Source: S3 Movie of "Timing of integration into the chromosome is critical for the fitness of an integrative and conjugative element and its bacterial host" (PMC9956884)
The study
ICEBs1 is an integrative and conjugative element that normally sits in the bacterial chromosome. When activated, it expresses its genes, can excise as a circle, replicate and transfer to other cells. The authors ask how excision and integration relate to the state of the host, using population assays and single-cell time-lapse microscopy.

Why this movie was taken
It shows cells (strain SAM426) carrying ICEBs1 with a functional excisionase gene (xis+, called wild type), as the counterpart to a movie of cells whose element lacks xis and cannot excise. Cells were grown at 37°C in minimal medium with arabinose; xylose was added for 60 min to express rapI, which activates the element. They were then washed and spotted onto nutrient-rich agarose pads. Single greyscale panel, apparently phase contrast (not stated), with cells dark; no fluorescence is shown. One frame every 3 min for 3 h; the printed clock runs 00:00 to 03:00 (h:min) and starts after the induction. Scale bar 5 µm.

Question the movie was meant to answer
What happens to individual cells and their descendants over the hours after this element has been activated?

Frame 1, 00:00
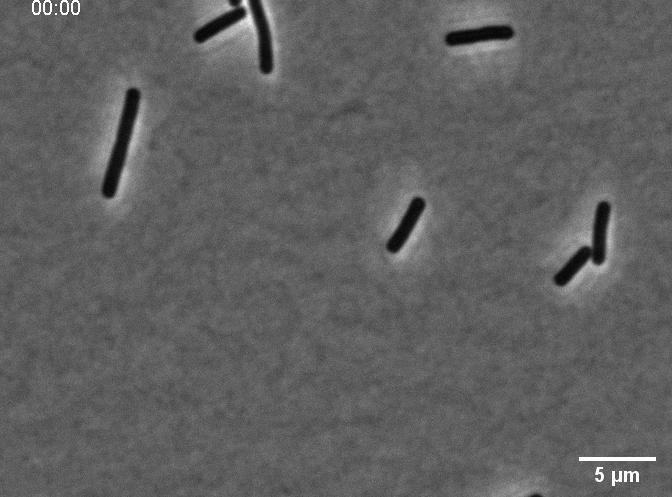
These *Bacillus subtilis* cells have just come off an hour of RapI expression, so ICEBs1 should already be active in most of them, although nothing in their form shows it yet. From other work, the roughly 20 kb element normally sits in a leucine tRNA gene, kept silent by its repressor ImmR. RapI triggers the protease ImmA to cleave ImmR, and the element's genes switch on. Integrase and Xis then cut it out as a circle, which replicates by rolling circle and can pass through its conjugation machinery into a neighbour. Because rapI induction ended with the wash, the circle could later reintegrate, persist or be lost as cells divide.

The cells here are scattered singles and small groups, intact and evenly dense, without ghosts or swelling that would mark lysis. Most are about 3 to 4.5 µm long. One is near 7 µm, probably two unseparated cells or one close to division, and a touching pair at an angle may be recent sisters. Phase contrast cannot report excision or copy number, so the test is indirect: on rich medium, do these cells and their descendants elongate and divide normally, or do some slow, filament or die once the element can leave the chromosome?

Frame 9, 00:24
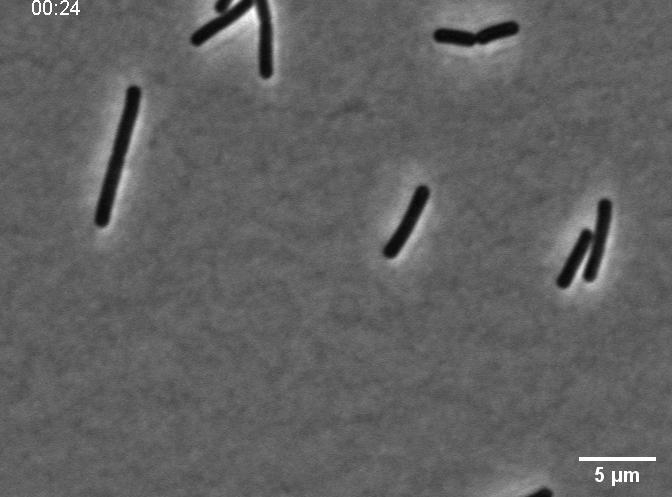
Every cell that can be measured whole is growing, so an hour of ICEBs1 activation has not stopped wall synthesis or metabolism. Each has lengthened by roughly a quarter to a third in 24 min at constant width, a doubling time near one hour. That is slow for *B. subtilis* in rich medium, but adaptation from minimal medium or pad conditions could explain it as well as any burden from the element.

One cell also completes division: a mid-cell notch is clear by 00:12, and the two halves then hinge apart into a V as the wall around the septum is probably split by autolysins. FtsZ-dependent division therefore still works, at least there. The longest cell reaches about 9.5 µm without separating; it may already contain a septum, invisible here, or be delayed in division. The touching pair swings nearly parallel as its cells lengthen against each other.

No cell lyses. Any cost of activation is not yet evident, and excision cannot be judged from shape.

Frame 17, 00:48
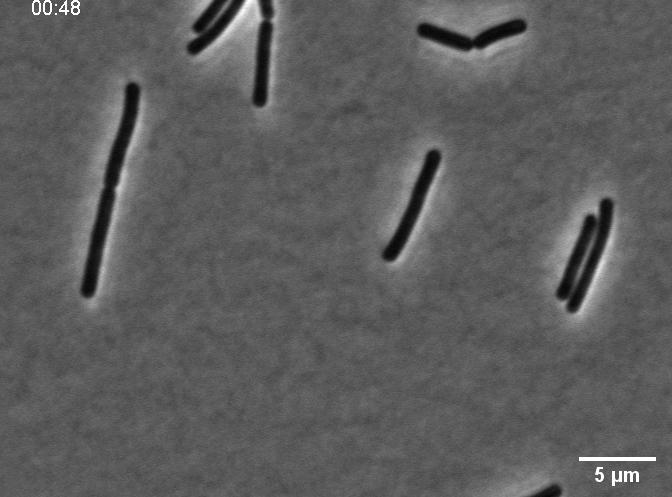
The cells have sped up: the longest cell and the isolated cell lengthen by just over 50% in 24 min, a doubling time near 40 min. This favours recovery from minimal medium as the main reason for the earlier slow growth, although a smaller cost of active ICEBs1 cannot be excluded. The V-shaped sister pair lags, gaining only about a third to reach about 3.7 µm each, so not every cell shares the acceleration.

Division keeps pace in some cells. The longest cell gains a mid-cell notch by about 00:33–00:36 that deepens by 00:48, leaving two nearly equal halves of about 7 µm, still end to end. In *B. subtilis* the septum forms before autolysins split it, so a septum was probably already present at 00:24; this weakens the case for blocked division. A second cell, in the cluster, separates similarly. The isolated cell reaches nearly 8 µm with no notch, perhaps with a hidden septum. The earlier sisters remain joined at their new poles.

No cell lyses, and none has clearly stopped growing. Most cells tolerate activation so far; whether their element excised remains unseen.

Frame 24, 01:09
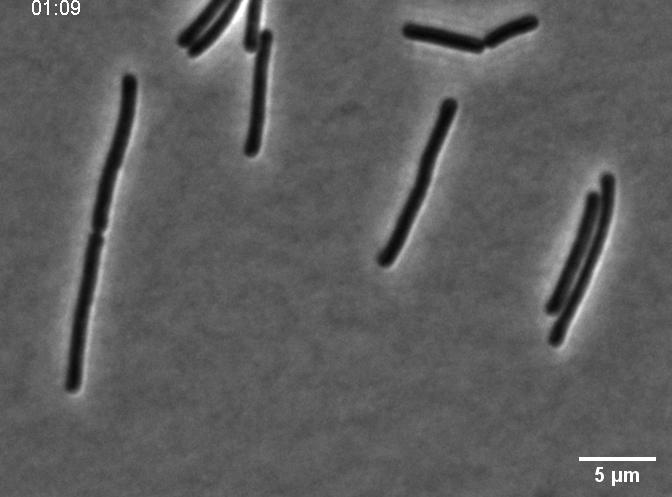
Most cells hold or slightly raise their pace, so activated ICEBs1 is not visibly draining them: the longest chain and the isolated cell lengthen by about 50% in 21 min, a doubling time of roughly 35–37 min. One member of the V-shaped pair is the exception. It has barely lengthened since about 00:48, from 3.7 to 3.8 µm, while its sister goes from 3.7 to just over 5 µm. Because these sisters share a division and a pad, the difference probably lies within the cell, such as unequal element load, DNA damage or a defective chromosome; none can be seen. It remains intact, so it is stalled, not lysed.

In the cluster, the joined daughters part by 01:06 and one slips alongside the other, a release of built-up growth strain once the remaining wall link breaks. Elsewhere separation lags growth: the halves of the longest cell exceed 10 µm and stay joined, and the isolated cell reaches about 12 µm without a clear notch. Hidden septa in unseparated chains, common in fast-growing *B. subtilis*, or delayed division would both fit.

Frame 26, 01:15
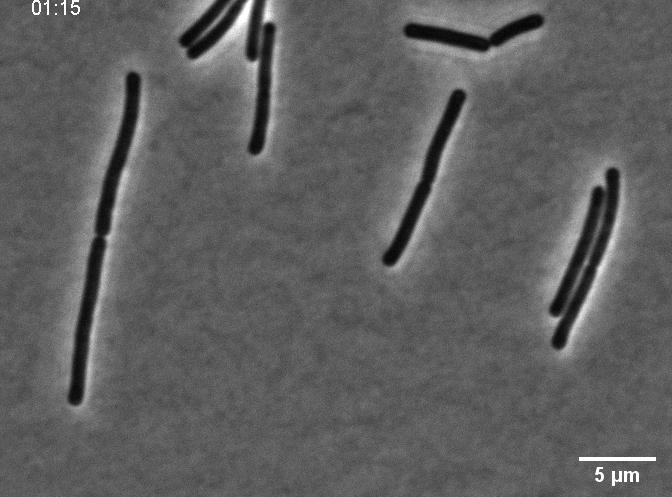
Growth drops abruptly in cells that had been accelerating: the longest chain and the isolated cell, which added about 5–7% every 3 min until just before 01:09, add only about 2–3% per 3 min by 01:15. Because unrelated cells slow within the same few minutes, a shared change on the pad is likelier than separate responses to each cell's element, although the cause is not visible.

Division sites nevertheless emerge in two long cells, which favours septa hidden in growing rods over blocked cytokinesis. The isolated cell develops a notch, faint at 01:12 and clear with a small kink by 01:15, and the longer cell of the side-by-side pair gains one too. Both notches sit near mid-length, leaving halves of about 6 µm. FtsZ probably placed these septa between segregated chromosomes some time ago; autolysins now appear to be opening the outer wall. ICEBs1 activation therefore has not prevented division in these cells. The halves of the longest chain still show no clear new notch.

The stalled sister remains near 4 µm and intact, while its partner still lengthens slightly. In the cluster, the separated daughters keep sliding past each other. Excision itself remains unseen.

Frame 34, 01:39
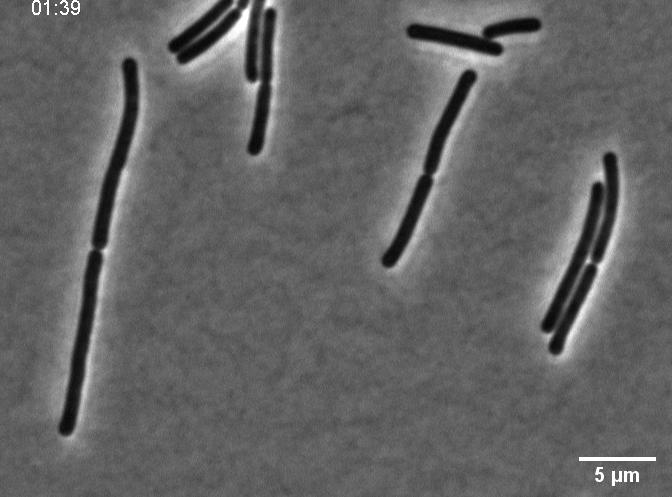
Slow growth persists in nearly every cell: cells visible whole lengthen by only about 11–16% in 24 min, a doubling time of roughly 135–145 min, against 35–40 min before 01:09. A burden from activated ICEBs1 could contribute, but because the cells slow together, a shared pad effect such as limited oxygen, cooling or light stress fits better. The xis-less counterpart shows no common dip at this clock time: one long cell there still doubles in about 40 min while another slows on its own, which again points to something local to this pad.

Separation continues despite slower growth. The isolated cell's notch and that of the longer paired cell open into clear gaps, and a cluster cell gains a mid-length notch by 01:39, probably as autolysins finish opening septa built earlier. The longest chain's halves reach about 12 µm without a clear new notch, so delayed division there remains possible.

The stalled sister is still near 4 µm and intact. Its partner's growing pole pushes past it, so their wall link has probably broken. No cell lyses, whereas lysis is already under way at this clock time in the xis-less cells.

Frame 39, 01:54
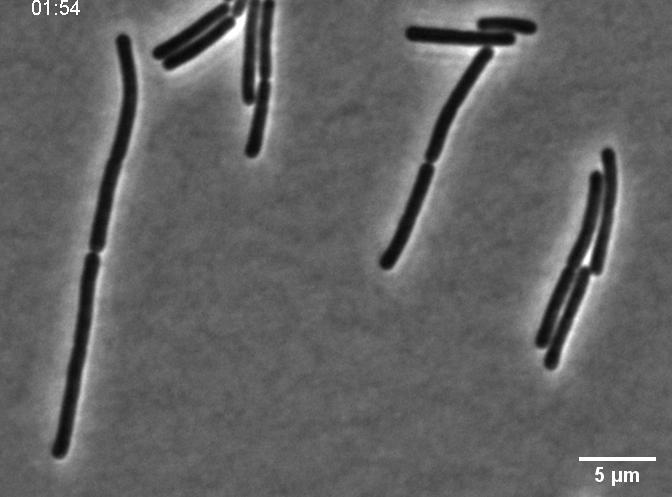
Growth has partly recovered: *B. subtilis* cells visible whole, apart from the stalled sister, lengthen by roughly 9–17% in 15 min, a doubling time of about 65–120 min. The broad slowdown at 01:39 was therefore not an irreversible arrest. A passing pad effect would fit, but so would an element burden that eases; neither can be read from cell form.

The notched cell of the side-by-side pair completes separation. Its daughters' poles fall out of line by 01:51 and overlap by 01:54, so the last wall link has probably broken and growth strain is released. The unnotched neighbour bends near mid-length, perhaps at a hidden septum. The longest chain's halves reach about 13–14 µm with no clear new notch, keeping delayed division possible.

The stalled sister stays near 4 µm and intact. The isolated cell's growing pole meets the sister's partner, and by 01:54 both sisters have swung nearly parallel, probably pushed passively. Contact like this could permit conjugation, but no transfer is visible.

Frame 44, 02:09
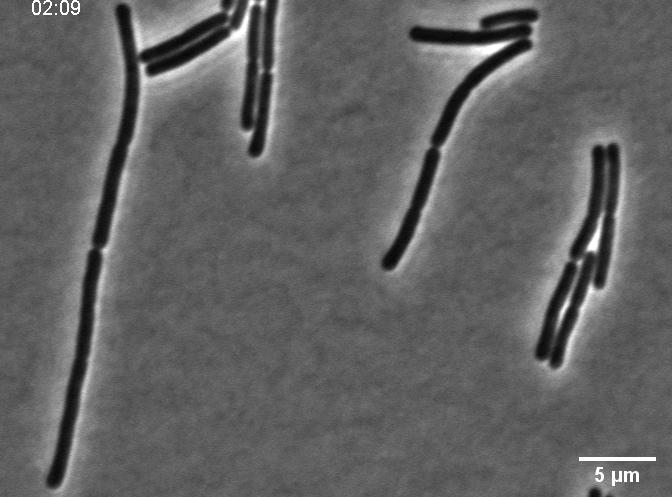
The bent cell of the side-by-side pair has now divided: its notch opens into a gap at the bend by 02:09, so a hidden septum there was the right reading. Its daughters, about 7 µm each, remain end to end, as autolysins probably open the outer wall. The adjacent cell shows a mid-length notch too, and the isolated pair's daughter farther from the sisters gains a fainter one. Division therefore continues into another generation after ICEBs1 activation.

Growth holds at about 11–17% in 15 min, similar to the previous interval, so the cells have not regained their earlier fastest pace. The longest chain's halves reach 15–16 µm with only slight mid-length narrowing, perhaps early signs of unopened septa.

The stalled sister stays near 4 µm and intact while its partner lengthens by roughly a tenth. The isolated cell's other daughter bends as its pole slides along that partner. Two cluster cells now reach the long chain, creating another possible route for conjugation, but transfer remains unseen.

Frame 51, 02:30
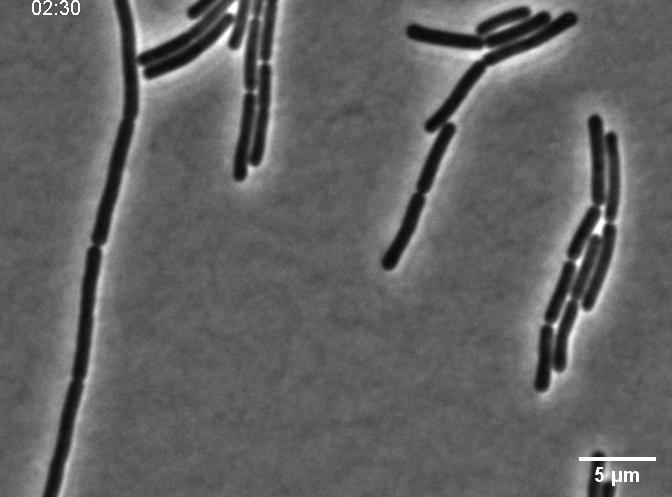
Separation now runs ahead of growth: septa laid down earlier are opening across the lineages, so most cells become shorter while lengthening continues at about 20–25% in 21 min, close to the recent pace. The side-by-side group goes from four cells to eight, most near 4–5.5 µm. The bent daughter of the isolated pair splits at its bend, its sister's notch opens fully, and the wall link between them breaks by 02:27, letting their poles slip past each other. As growth is slower than at its peak, this may also reflect the shorter cells typical of slower-growing *B. subtilis*.

Both halves of the longest chain now show a notch and slight kink near mid-length, which favours septa that were slow to open over blocked division.

The stalled sister remains near 4 µm and intact, yet its partner divides into two cells by about 02:24. Their shared parent was therefore able to yield a proliferating lineage, and the defect stays confined to one cell. Whether ICEBs1 causes it remains unseen.

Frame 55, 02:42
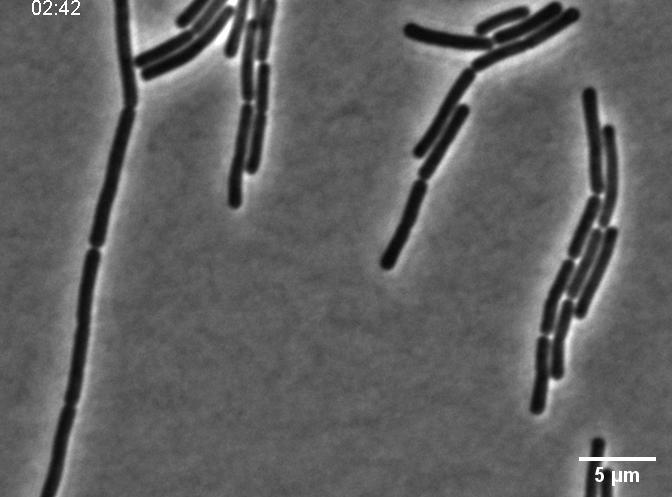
Lengthening again exceeds separation: most descendants gain about 10–20% in 12 min, a doubling time of roughly 45–85 min and perhaps slightly faster than before. The cells shortened by the last round of separations are therefore proliferating normally, not dividing down without growth.

Separation continues locally. One of the two cluster cells against the long chain splits by 02:42, and another cluster cell shows a faint mid-length notch. Both late notches in the longest chain sharpen, supporting slow-opening septa, although its segments remain about 9–10 µm.

Wall links are giving way too. In the isolated lineage, the cells that parted at 02:27 slide alongside each other as they elongate. In the side-by-side group, two end-to-end cells slip out of line by about 02:36 and close the gap beside them, so growth is starting to pack a file into a microcolony.

The stalled sister stays near 4 µm and intact, while its partner's daughters lengthen. Its arrest thus appears lasting, and neither contact nor shared medium has spread it.

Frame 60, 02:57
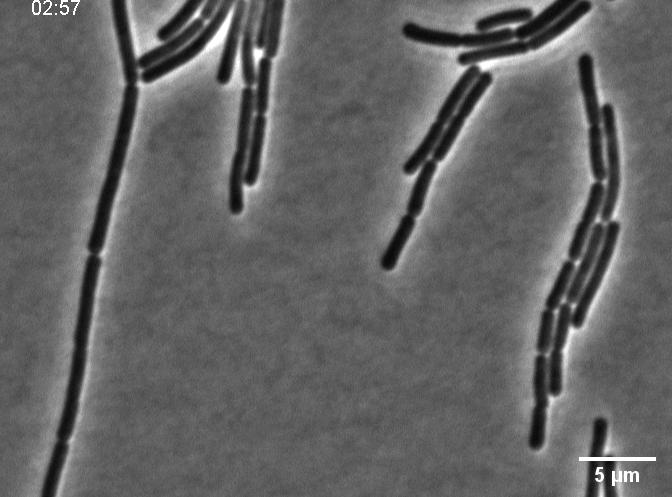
Separation overtakes growth again: visible cells lengthen about 15–25% in 15 min, a doubling time of roughly 50–70 min, while many septa open at once. In the side-by-side group four of eight cells split, several daughters being only about 3 µm, against 6 µm for the halves at 01:15. *B. subtilis* typically divides at shorter lengths when growing slowly, so declining pad conditions could explain this. The longest chain also opens its septa: both late notches become clear gaps. Its segments between gaps still reach 11–12 µm with only faint narrowing inside them, so neighbours on one pad differ widely in septation or septum opening.

Two cells of the isolated lineage divide, and the sisters at its old bend slip apart, so that wall link has probably broken. One daughter of the stalled cell's partner gains a mid-length notch, extending the healthy sister lineage to another generation. The faint cluster notch also opens. Deeper in the cluster, crowded cells overlap and look paler, but separate rods are resolved again by 02:57, so this is packing, not lysis.

The stalled cell remains near 4 µm and intact, after about two hours without growth. Most descendants thus proliferate after activation; ICEBs1's own fate remains unseen.

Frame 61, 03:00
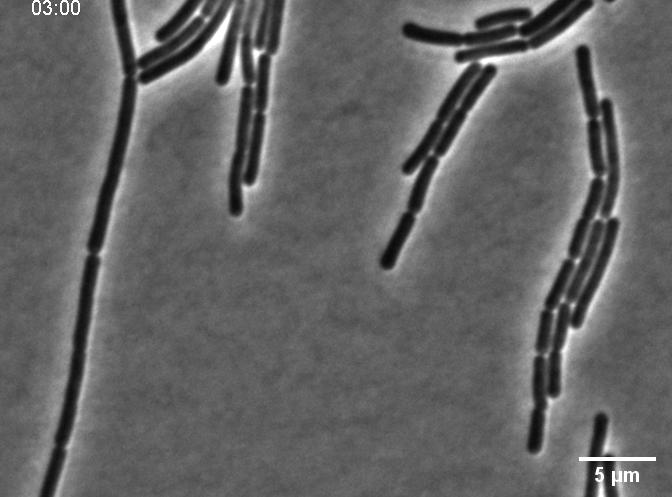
Division continues to the last frame. In the isolated lineage, a cell about 6.5 µm long gains a clear mid-length notch, and in the side-by-side group one of about 5 µm does too, as autolysins probably begin opening septa already in place. Their halves are only about 2.5–3.3 µm, continuing the trend to shorter cells. Lengthening of roughly 3–4% in 3 min fits the recent doubling time of about an hour. The longest chain keeps its opened gaps, but the segments between them are about 12–13 µm and show only faint mid-length narrowing, so whether septation or separation is slow there is unresolved.

The stalled cell stays near 4 µm, intact, beside its proliferating sister's descendants. Over three hours, then, most cells exposed to activated ICEBs1 founded dividing lineages, one arrested, and none visibly lysed. In the xis-less counterpart, cells also grow at first, but lysis starts at about 01:18 and only one short rod remains by about 02:21. Being able to excise therefore probably spares the host the cost of an active element trapped in its chromosome, although this movie alone cannot show excision, reintegration or loss.

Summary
RapI relieves ImmR repression of ICEBs1, and from other work the element then excises in over 90% of cells, replicates as a circle and can transfer [PMC3715440]. This movie shows only host growth and form. At 00:00 the *Bacillus subtilis* cells are intact rods, mostly 3–4.5 µm long. All measurable cells elongate by 00:24, probably while recovering from minimal medium, and doubling reaches about 35–40 min by 01:09. Growth then slows abruptly and broadly, to more than two hours per doubling between 01:15 and 01:39, and later recovers to about an hour. The xis-less movie shows no common dip at that clock time, so the slowdown is probably local to this pad. Septa become visible well after they probably form. From 02:30 many open together, and growth strain makes separated cells slip alongside each other into small microcolonies. In the side-by-side group, two founders become eight cells by 02:30 and about a dozen by 03:00. One daughter from the early division stalls near 3.7–4 µm at about 00:48, while its sister's line proliferates. In the longest chain, the notches seen at 02:30 are clear gaps by 03:00, although its segments remain about 12–13 µm. No visible cell lyses.

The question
Most visible cells given activated, excision-competent ICEBs1 keep growing and found dividing lineages: compare the few rods at 00:00 with the separated daughters at 01:54 and the multigeneration groups at 02:30 and 03:00. One cell stops elongating, seen beside its growing sister at 01:09 and still intact at 03:00. In the xis-less counterpart, cells also grow and some divide at first, but lysis starts at about 01:18 and only one rod of about 3 µm remains intact from about 02:21. The contrast supports excision as what makes activation survivable. It agrees with population work in which induced wild-type cells kept about 90% of uninduced viability, while excision-defective elements cut it to about 10% or less, because they replicate while stuck in the chromosome [PMC3715440]. However, phase contrast does not show which cells were activated, or whether the element excised, reintegrated, transferred or was lost. The few founders, with some lineages leaving view, give no reliable frequencies.

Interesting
1. One sister arrests at about 00:48 (clear by 01:09) while the other proliferates. Unequal element load, DNA damage or a defective chromosome could cause this. The arrest is clear, but its cause is not. It also differs from the xis-less outcome, in which cells elongate and then lyse. Labelled ICEBs1, an SOS reporter, DNA and viability stains, and an element-free control would separate these.

2. The longest chain keeps segments of about 12–13 µm at 03:00 while nearby cells divide to about 3 µm. Hidden septa with low autolysin activity (a chaining state), or division delayed by DNA damage, would fit. The difference is certain; I slightly favour slow separation, because its earlier notches did open, late. Membrane and DNA dyes, with SigD and SOS reporters, would test it.

3. From 01:09 to 03:00 the isolated lineage's pole farthest from the sisters, and the outer pole of the stalled cell's partner, hardly move, so elongation pushes each lineage mainly one way. Old poles may stick to the pad or glass. I am fairly sure of the pattern but not the mechanism. Pulsed wall labelling would separate anchoring from asymmetric growth, and changing the surface would test adhesion.

